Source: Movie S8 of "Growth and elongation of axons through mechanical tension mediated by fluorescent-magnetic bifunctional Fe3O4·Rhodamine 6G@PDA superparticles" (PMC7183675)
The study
The authors load neural cells with fluorescent, magnetic iron oxide particles coated with polydopamine (FMSPs), place a permanent magnet beside the dish, and ask whether the resulting pull affects neurites and axons.

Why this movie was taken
It is the blank control, with no particles and no magnetic field. Primary dorsal root ganglion neurons from 1-3-day-old Sprague-Dawley rats were cultured with NGF in a two-compartment microfluidic chamber. Cells are plated in the left, cell-body compartment; 150 µm long microchannels, too low for cell bodies, connect it to the right, distal-axon compartment. Single panel, differential interference contrast (20× objective, 2.5× zoom), no fluorescent marker. The methods give 2.5 min per frame; no clock is printed, so it is unsure whether the 240 movie frames keep that interval. Scale bar 50 µm. Dashed white circles were added by the authors; in the matching figure, white circles mark growth cones.

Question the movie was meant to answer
Without particles or magnet, how do axons and their growth cones behave over time around the microchannels, in what directions and how fast?

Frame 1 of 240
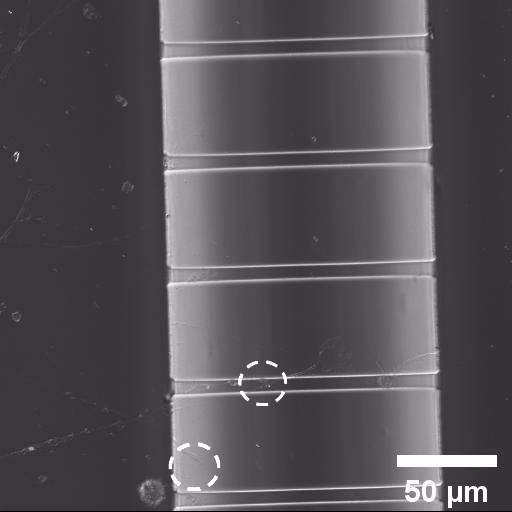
Sensory neurons from newborn rat dorsal root ganglia are regrowing axons here, with NGF sustaining them and nothing added to pull them. Each axon advances by its growth cone: actin polymerises at the leading edge, adhesions grip the substrate, and microtubules follow to consolidate new shaft. When grip or assembly fails, the tip stalls or retracts. Channel walls restrict the path but do not impose a direction, so this control asks what growth cones do by themselves, and how fast.

Outgrowth is already under way. In the cell-body compartment, thin neurites, including a beaded, probably bundled one, run toward the barrier; no neuronal soma is clearly identifiable. The circled growth cone inside a microchannel lies roughly 45 µm from the entrance, with small swellings behind it that could be varicosities or debris. The second circled tip lies between channels, just inside the barrier edge. Near the first, a fine process leaves the channel line and ends in a faint fan resembling a spread growth cone, and another filament lies near the exit. Some axons have therefore probably slipped under imperfectly sealed polymer, so not all are confined. No axons are evident in the open distal compartment. One frame cannot show which tips are advancing.

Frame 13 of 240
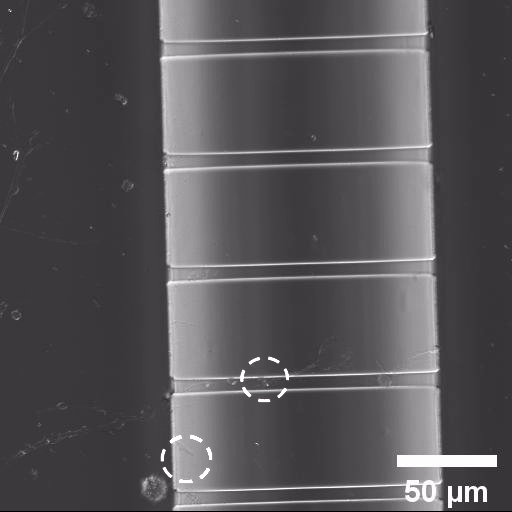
The axons are not moving as one front: neighbouring tips extend, stall and withdraw within the same half hour, taking 2.5 min per frame. The circled growth cone in the microchannel is nearly stalled, shifting about 1 µm, while the process under the barrier shortens by roughly 5 µm, back toward the cell-body compartment (about 10 µm/h). Probably its adhesions are too weak to hold the protruding actin against actomyosin contraction.

The largest movements are in the cell-body compartment, farther from the circled tips. A neurite that ended close to the barrier withdraws about 25 µm, most of it within some 10 min, and its bowed shaft straightens, as expected if its grip fails and stored tension is released. Beside it, a neurite with a spread, branching tip extends perhaps 25–30 µm, largely parallel to the barrier, so growth there is not directed at the channels. The beaded neurite nearer the circled tips loosens into several strands, which supports a bundle.

The fan beside the channel stays spread but changes outline and widens toward the distal side, so it may be a live growth cone probing the substrate more than advancing.

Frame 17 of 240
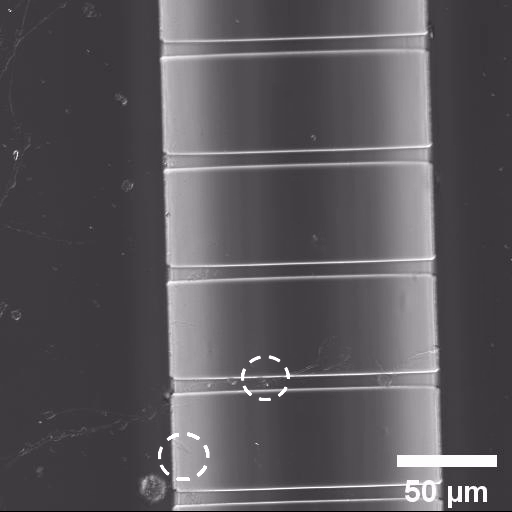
The two circled tips continue to behave differently. The growth cone in the microchannel stays within about 1 µm of its earlier position, so it is paused, while the tip under the barrier edge draws back about another 2 µm toward the cell-body compartment. At 2.5 min per frame that is again roughly 10 µm/h, and its short visible process looks shorter, which favours slow, sustained withdrawal over a brief slip. Probably contraction slightly outpaces adhesion and assembly.

The fan beside the channel remodels without clear advance: its rounded outline gives way to narrower, divided lobes, and the shaft behind looks more distinct. Its actin-rich veil is probably thinning between more stable extensions, so the earlier distal widening has not become outgrowth.

In the cell-body compartment, a thin neurite farther from the channels is now traceable running along the barrier. It may have grown, or an existing neurite may have shifted, tightened or come into focus. The bundle near the barrier rearranges only slightly.

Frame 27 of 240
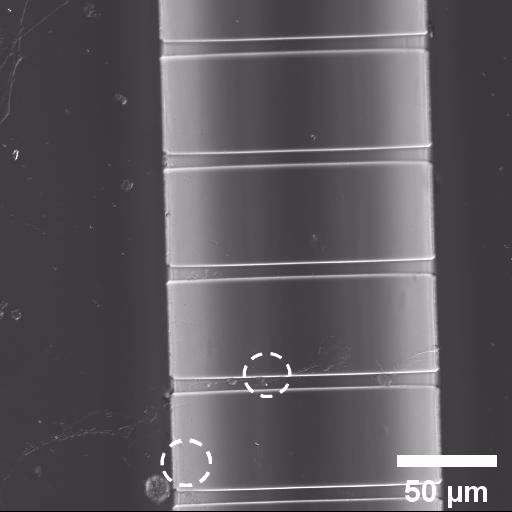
Withdrawal under the barrier runs almost to completion. The visible process inside the barrier edge keeps shortening, from about 12 µm to a stub of a few micrometres (roughly 15–20 µm/h if frames are 2.5 min apart). The authors' circle slides about 3 µm along the edge meanwhile, but no process is seen to follow it, so contraction still outpacing adhesion is the simpler reading. In the microchannel the circle drifts about 2 µm toward the wall while the small spots it encloses stay in place, so that structure remains paused.

The fan loses more of its broad outline and becomes narrow spikes without reaching farther, probably because its veil collapses around stiffer actin bundles.

In the cell-body compartment, the neurite that had grown parallel to the barrier meets a thin strand running the other way. The two join into one thicker, straighter line, which then leaves the spot it had reached and swings away from the barrier. That is consistent with neurites adhering to each other and tension pulling the joined pair free. The neurite that had withdrawn from the barrier fades from view.

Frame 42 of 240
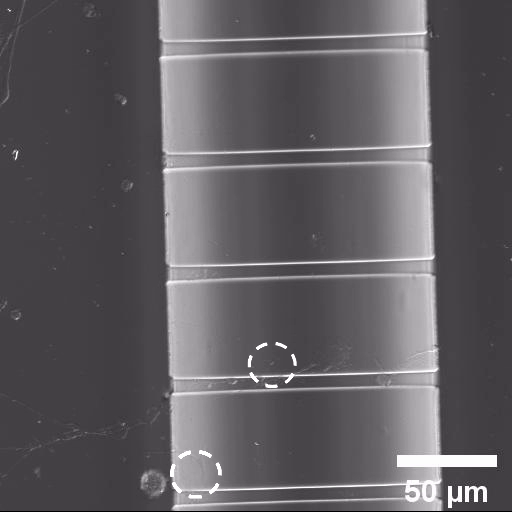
The lower axon grows back under the barrier after withdrawing almost completely. A curved shaft first becomes visible in the cell-body compartment, meeting the barrier near the place where the process had entered. Its barrier end then slides nearly 10 µm along the edge, and a fresh process extends about 14 µm in 20 min, roughly 40 µm/h at 2.5 min per frame and faster than the authors' circle suggests. A faint rounded outline around it is probably a spread lamellipodium with renewed grip. Most likely this is the same axon re-anchoring at a new spot, although a branch or neighbour using the same gap cannot be excluded.

In the microchannel, the original small spots stay where they were. A separate small tip appears about 10 µm away, beyond the channel wall and under the barrier, and the circle moves onto it. It is probably a side protrusion probing the gap, which supports a leaky seal; a whole growth cone crossing the wall was not seen.

The nearby fan remains lobed without clear advance. In the cell-body compartment, the bundle separates into sharper, longer-looking strands, perhaps through growth or altered tension.

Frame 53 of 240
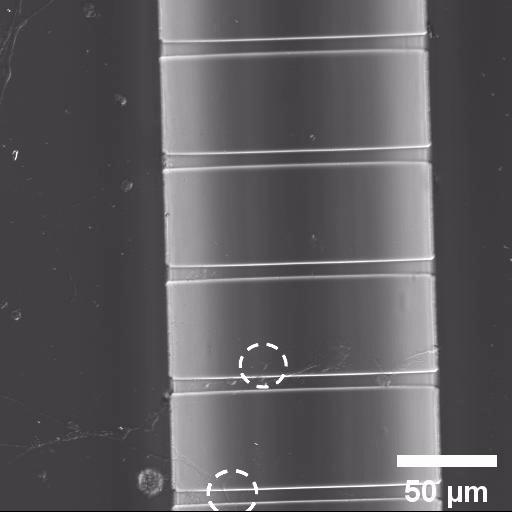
The axon under the barrier edge has switched to sustained outgrowth. Its growth cone, judged mainly by the authors' circle, travels about 21 µm: roughly 18 µm distally and 10 µm sideways, reaching the wall of the next microchannel. At 2.5 min per frame that averages about 45 µm/h, near 40 at first and 55 later. A thin, fairly straight shaft now trails obliquely from the barrier edge and can be followed back across it toward the neurite bundle, so the axon is truly elongating. Probably new adhesions let actin flow pull the tip forward while microtubules fill in behind.

The small protrusion beside the other channel does the opposite: it leans and draws back about 4 µm toward the cell-body compartment, while the spots inside the channel do not move. Growth and withdrawal thus coexist in the same chamber, so local adhesion and cytoskeletal state, more than a shared cue, probably set direction.

The fan's spikes look sharper without clear advance, and a bundle strand is now traceable closer to a channel mouth, through growth or repositioning.

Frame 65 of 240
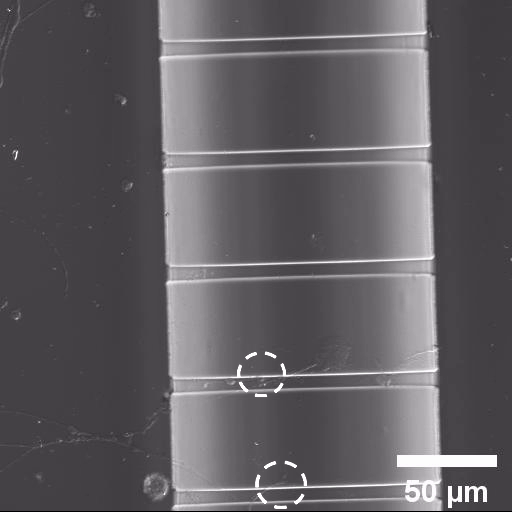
The axon that began growing under the barrier keeps elongating while changing its path. Its growth cone, judged mainly by the authors' circle, gains about 24 µm distally, or roughly 50 µm/h at 2.5 min per frame. It first dips into the neighbouring microchannel, then turns and climbs back across the wall, where a thin oblique process is now visible. The channel wall therefore neither captures nor stops it, again supporting a leaky seal. Probably actin assembly and adhesion shifted to one side of the growth cone, steering it without halting elongation.

The small protrusion beside the other channel draws back to the wall and is gone, leaving only the fixed spots inside the channel, so its excursion was brief. The nearby fan broadens again without clear advance, consistent with its veil refilling between spikes.

In the cell-body compartment, the bundle now clearly forks: one arm runs to the channel mouth, the other to the barrier edge where the lower axon enters. Axons that travelled together thus probably separate at the barrier. The granular rounded body drifts about 3 µm toward the barrier.

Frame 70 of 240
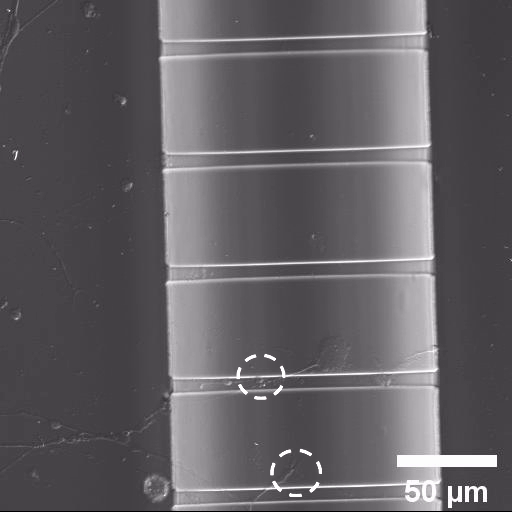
The axon that turned back across the channel wall is still elongating, now holding an oblique course under the barrier. Its growth cone, judged partly by the authors' circle, gains about 7 µm distally and 6 µm sideways, roughly 45 µm/h if frames are 2.5 min apart. A sharper, straight shaft now spans the channel behind it, and microtubules are probably filling in the new segment while the tip keeps its grip.

The spots in the original channel stay fixed, so that structure is paused or is not a growing tip. The nearby fan gathers into a more compact, rounded sheet on a clearer single shaft, consistent with its veil refilling and side protrusions withdrawing, still without clear advance.

In the cell-body compartment, the bundle's arm beside the channel mouth looks thicker and more continuous, perhaps because neurites adhere along one another, although tension or focus could contribute.

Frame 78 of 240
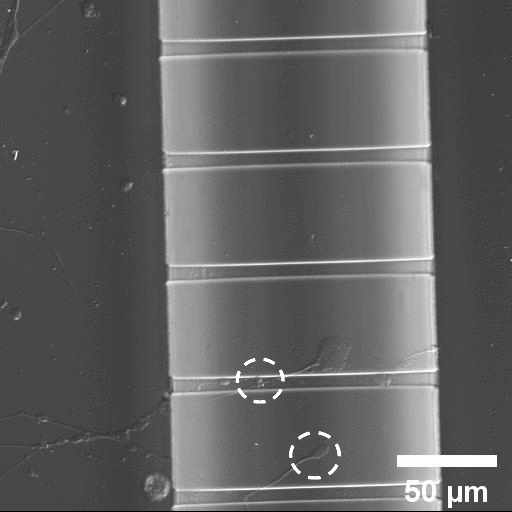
The axon under the barrier keeps its oblique course but is slowing as its tip spreads. Judged mainly by the authors' circle, its growth cone gains about 10 µm distally and 8–9 µm sideways, falling from roughly 45 to 30 µm/h if frames are 2.5 min apart. A small flared tip now ends a sharper shaft that still bends inside the neighbouring channel, where it continues across the far wall. Probably adhesions along the shaft hold that bend while more actin goes into widening the veil, though better focus could sharpen the tip.

The spots in the original channel stay fixed. A faint process now appears to cross the channel through them and continue toward the nearby fan. They may therefore be a varicosity or side protrusion on the fan's axon, making the reading of a paused growth cone uncertain. The fan becomes fuller and sharper-edged without clear advance.

In the cell-body compartment, a distant neurite bows into a clearer continuous arc, through growth or changed tension.

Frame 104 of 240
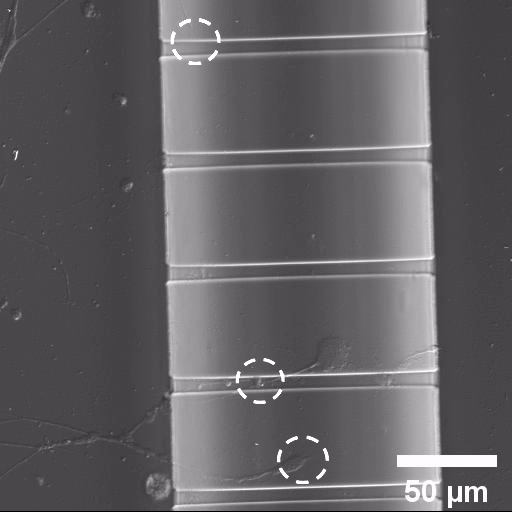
The axon under the barrier goes from outgrowth to retraction, and the change shows along its shaft as well as at its tip. Judged mainly by the authors' circle, its growth cone first gains about 4 µm, then withdraws about 11 µm, near 14 µm/h at 2.5 min per frame. As the retreat begins, the bend lifts out of the neighbouring channel within about 20 min and the shaft takes a straight, shallower path under the barrier. The growth cone stays spread meanwhile and narrows only later. Probably adhesions beneath the shaft gave way and tension pulled the bend straight, without collapse of the tip coming first. The turn, which had looked stable, had not become anchored axon.

A third marked tip appears farther along the barrier, spread and trailed by a visible shaft. It advances about 14 µm (roughly 17 µm/h), mostly across the channel axis, and reaches a microchannel wall. Neighbouring axons thus still act independently.

The marked structure in the original channel does not move, which fits a varicosity or anchored side protrusion. The fan stays broadly spread without clear advance.

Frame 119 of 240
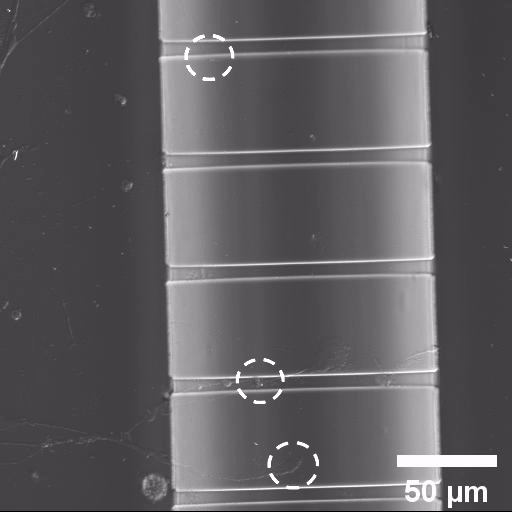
The most recently marked axon keeps exploring outward while the lower one gives up ground. Its growth cone, judged mainly by the authors' circle, moves about 10 µm (17 µm/h at 2.5 min per frame), roughly 7 µm distally and 8 µm sideways. A faint process follows it obliquely into the microchannel, and it reaches the opposite wall instead of turning along the channel, so the channel again fails to steer a tip.

The retracting axon withdraws another 4–5 µm early on, near 20 µm/h, then almost stops, with a gently curved shaft still behind it. Probably remaining adhesions now balance contraction, or most of the tension has been spent.

In the cell-body compartment, a neurite far from the bundle grows about 20 µm farther into view (around 30–35 µm/h), its tip splitting into fine branches, so outgrowth is not confined to the marked axons.

The structure in the original channel stays fixed. The fan and the bundle lose contrast together as focus softens, so their fading does not show that the fan's veil has collapsed.

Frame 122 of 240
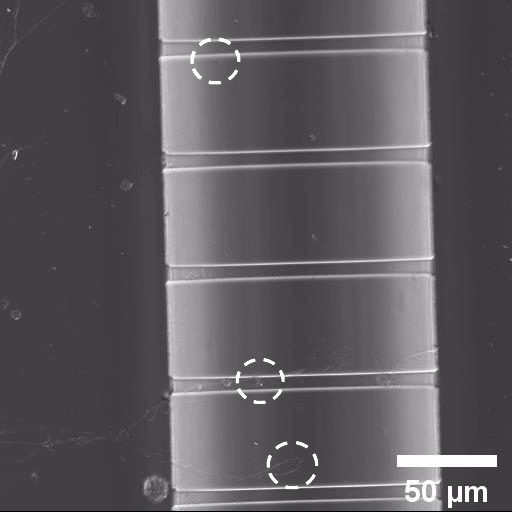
The most recently marked axon appears to speed up as its growth cone leaves the microchannel and passes under the barrier. The tip itself is hidden by the channel wall, but the authors' circle moves about 4 µm, roughly 3.5 µm distally and under 2 µm sideways, near 30 µm/h at 2.5 min per frame, up from 17. Its heading has also swung closer to the channel axis, perhaps because adhesion on the far side of the wall now couples actin flow to forward traction, though so short an interval cannot establish a lasting change.

The axon that had been retracting essentially stops, shifting only about 0.5 µm, and its tip opens from a single curved line into a narrow fork or loop. This fits renewed protrusion balancing contraction, as suggested earlier, but is not yet outgrowth.

The structure in the original channel stays fixed. The fan and the bundle's fine strands fade further along with stationary specks, so this is loss of focus more than a change in the cells.

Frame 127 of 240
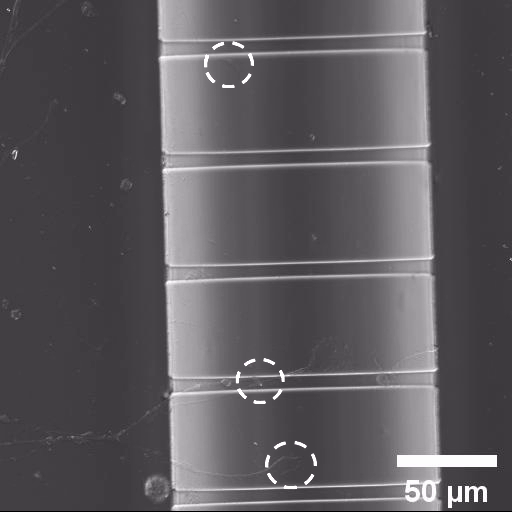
The newest marked axon keeps up its faster outgrowth. Judged mainly by the authors' circle, its growth cone gains about 7 µm distally and under 2 µm sideways, near 33 µm/h at 2.5 min per frame. That supports the swing toward the channel axis, although the axon is now under the barrier, without walls beside it. Coupling of actin flow to adhesions probably sustains this.

A faster change occurs in the cell-body compartment: the neurite with the branched tip reaches about 20 µm farther, most of it within some 8 min, with a curved shaft behind it. A filopodium already laid ahead may have filled in, because growth cones seldom travel that fast, and shifting focus may have revealed part of it.

The formerly retracting axon holds within 1 µm while its forked tip keeps changing outline, so protrusion still only balances contraction. The fan's outline is traceable again with a different edge contrast, as the focal plane shifts, so it had not collapsed. The structure in its channel stays fixed. The bundle looks more compact, with strands traceable past the channel mouth.

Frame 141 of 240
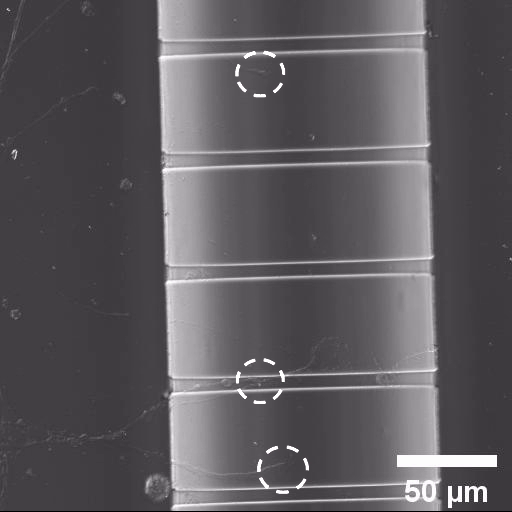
Outgrowth now appears in the cell-body compartment as well as under the barrier. A thin neurite extends its tip about 20 µm toward the barrier, around 35 µm/h if frames are 2.5 min apart. Another comes into view nearer the bundle and advances to about 20 µm short of the barrier. Neither lines up with a channel mouth, so a shared cue seems unlikely.

The newest marked axon, judged partly by the authors' circle, advances about 16 µm, mostly distally, near 30 µm/h, then slows sharply. Its faint tip becomes a small flattened outline, then a thin straight process beside a faint lobe, so its veil has probably narrowed around an actin bundle while part of it stays spread.

The lower axon resumes a slow retraction of about 4 µm (7 µm/h), its fork narrowing to one line. The balance with contraction described earlier was therefore only temporary.

The nearby fan keeps its outline without advance, and the structure in its channel stays fixed.

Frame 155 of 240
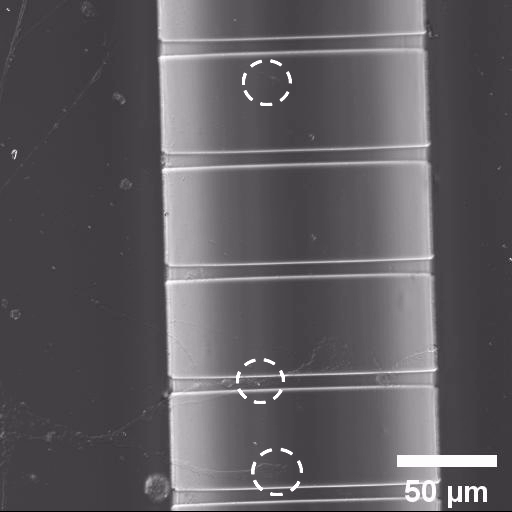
An unmarked axon now enters beneath the barrier where there is no channel. The neurite that had stopped about 20 µm short reaches the edge between two channel mouths, crosses it, and runs obliquely about 20 µm under the polymer toward the channel holding the fixed structure. It covers roughly 40 µm in all, near 70 µm/h if frames are 2.5 min apart, faster than any marked tip so far. Its growth cone has probably squeezed into a thin gap there.

The newest marked axon grows slowly on a new heading: the authors' circle moves about 6 µm (10 µm/h), roughly 3 µm distally and 4–5 µm sideways. Protrusion has probably shifted to one flank, so its alignment with the channel axis was temporary.

The lower axon withdraws another 3 µm (about 6 µm/h), its tip becoming a wavy loop, so renewed protrusion may be opposing contraction without overcoming it.

Farther away in the cell-body compartment, the other long neurite turns to run more nearly parallel to the barrier, reaching about 18 µm farther. The bundle thins, leaving bead-like swellings, and the structure in the original channel stays fixed.

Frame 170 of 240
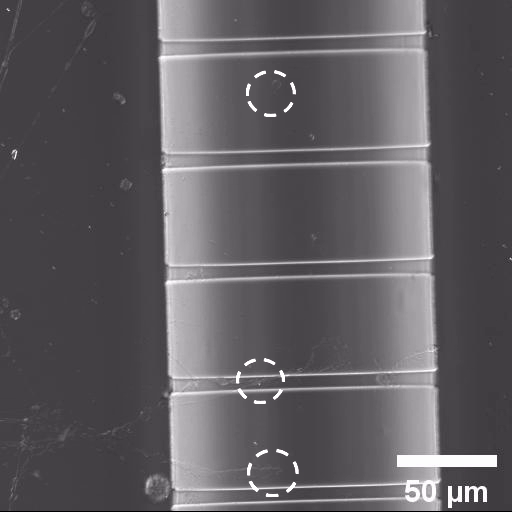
The axon that slipped under the barrier without a channel now reaches one from the side. Its shaft under the polymer straightens, meets the wall of the channel holding the fixed structure, and slides at the edge toward that channel's mouth, probably as tension takes up slack. Its part in the cell-body compartment fades, but the segment under the barrier remains, so the axon has not withdrawn.

The newest marked axon changes shape more than length. The authors' circle moves about 5 µm across the channel axis and 2 µm distally, roughly 9 µm/h at 2.5 min per frame, while the faint tip shifts perhaps 3–4 µm and opens into a small rounded outline. Its veil is probably respreading, with little new shaft.

The lower axon withdraws only about 2 µm (under 4 µm/h), and its looped tip thins to one line, so the renewed protrusion was brief.

The long neurite alongside the barrier reaches farther, with a spread and then elongated swelling near its end, probably its growth cone, while the shaft swings away from the barrier. In the bundle, a flared patch appears and strands now cross it. The structure in the original channel stays fixed.

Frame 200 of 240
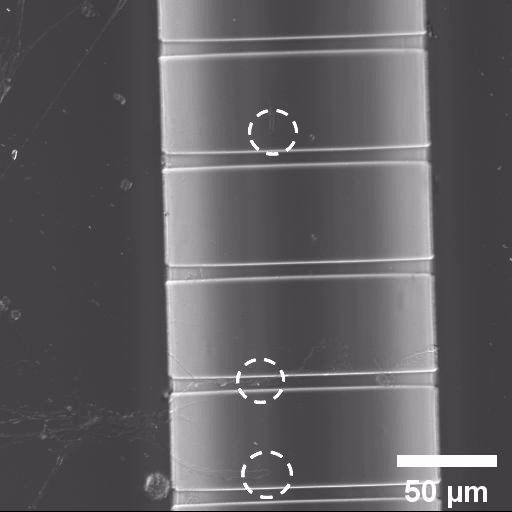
The newest marked axon has turned exploration into outgrowth, almost straight across the channel axis. Its visible tip hardly moves for the first 15 min (2.5 min per frame), then runs about 17 µm in the next half hour, near 34 µm/h, and slows to about 12 µm/h, for a total of roughly 23 µm. As it speeds up, its rounded outline narrows into a straight, slender process that ends about 10 µm from the next microchannel. Probably one flank's actin and adhesions won, and traction narrowed the veil as shaft followed.

The lower axon slips back about 3 µm in all, its tip a faint frayed outline; contraction still slightly exceeds grip. The structure in the original channel stays fixed, and the fan fades further, through veil thinning or focus.

In the cell-body compartment, the long distant neurite carries its swollen tip out of view, leaving a thin straight shaft, so it was still elongating. The bundle's strands now run in greater number to the barrier, an oblique strand has moved closer to it, and by the end short processes reach some 10 µm under the edge beyond the bundle.

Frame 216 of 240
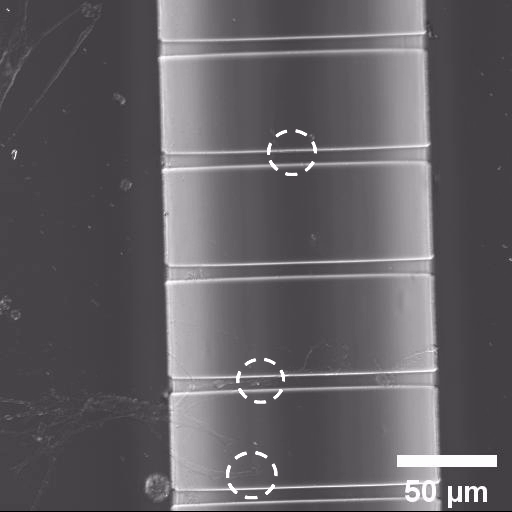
A new, unmarked axon grows beneath the barrier from the bundle. A process that was about 10 µm long at the start extends obliquely by roughly 25 µm, near 40 µm/h at 2.5 min per frame, alongside a shorter branch, and then opens into a small spread tip. It does not use a channel, so the gap under the barrier is open to several axons, probably because more of the bundle's strands now reach the edge.

The newest marked axon seems to turn distally on reaching the next microchannel. The authors' circle moves about 14 µm (20–23 µm/h), first across the channel axis and finally mostly along the near wall. The tip itself cannot be followed inside the channel, and its visible shaft still points across it, so guidance by the wall is only a possibility.

The lower axon draws back about 7 µm, most of it near 14 µm/h, leaving a thin straight shaft, so contraction again exceeds grip.

The fan's outline is clearer again, through remodelling or focus, while the structure in its channel stays fixed. A distant neurite shifts and thickens near its end, perhaps as tension relaxes.

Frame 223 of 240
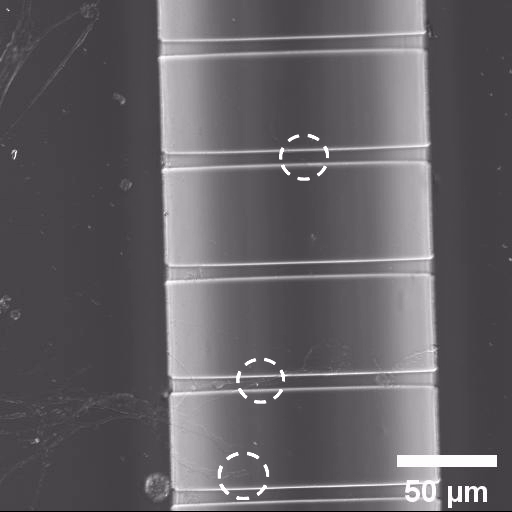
The newest marked axon probably continues along the microchannel, but only the authors' circle shows it, because the tip cannot be made out. The circle gains about 6 µm distally and 2 µm sideways, near 23 µm/h at 2.5 min per frame, moving off the near wall into the lumen, so the wall did not simply block it. If this is right, the step at the wall may bias adhesions and actin assembly along the axis without a strict barrier.

The unmarked axon under the barrier stops elongating quickly. Its spread tip reshapes, sending out and losing fine extensions for a net gain of about 3 µm, while its shaft widens into parallel strands. It has probably shifted from extension to exploration, possibly with a second neurite following along it.

The lower axon keeps withdrawing, about 4 µm (near 14 µm/h), and only a short, straight terminal process remains visible, as expected if contraction keeps exceeding grip.

The structure in the original channel stays fixed. The fan's outline weakens again, and the bundle's loops look thinner and more open, through remodelling or a slight focus change.

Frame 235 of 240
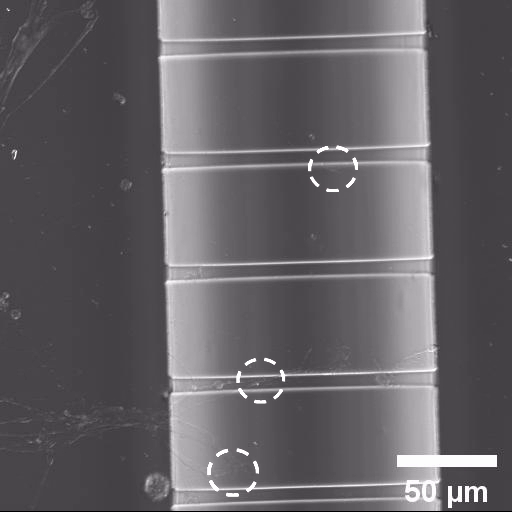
The newest marked axon leaves the microchannel again. Judged mainly by the authors' circle, its growth cone gains about 14 µm distally while drifting 5–6 µm sideways, near 30 µm/h at 2.5 min per frame. A small flared tip becomes visible late in the interval at the near wall, partly under the barrier. Probably adhesions on that flank steer it while traction stays strong. Any alignment with the channel was therefore brief: the channel may bias heading but does not hold the tip.

Under the barrier edge, the unmarked axon's paired strands separate. One ends short, while the other runs obliquely into the area of the lower axon's tip, so two axons now share that spot. The lower axon's circle retreats another 5 µm, but its straight terminal process can no longer be told from the newcomer, and further retraction is less certain.

The fan's rounded outline breaks into narrower, frayed lobes without clear advance, and the structure in its channel stays fixed. In the cell-body compartment, distant neurites broaden into a flared patch, perhaps through unbundling or veil spreading, while the bundle becomes more clumped.

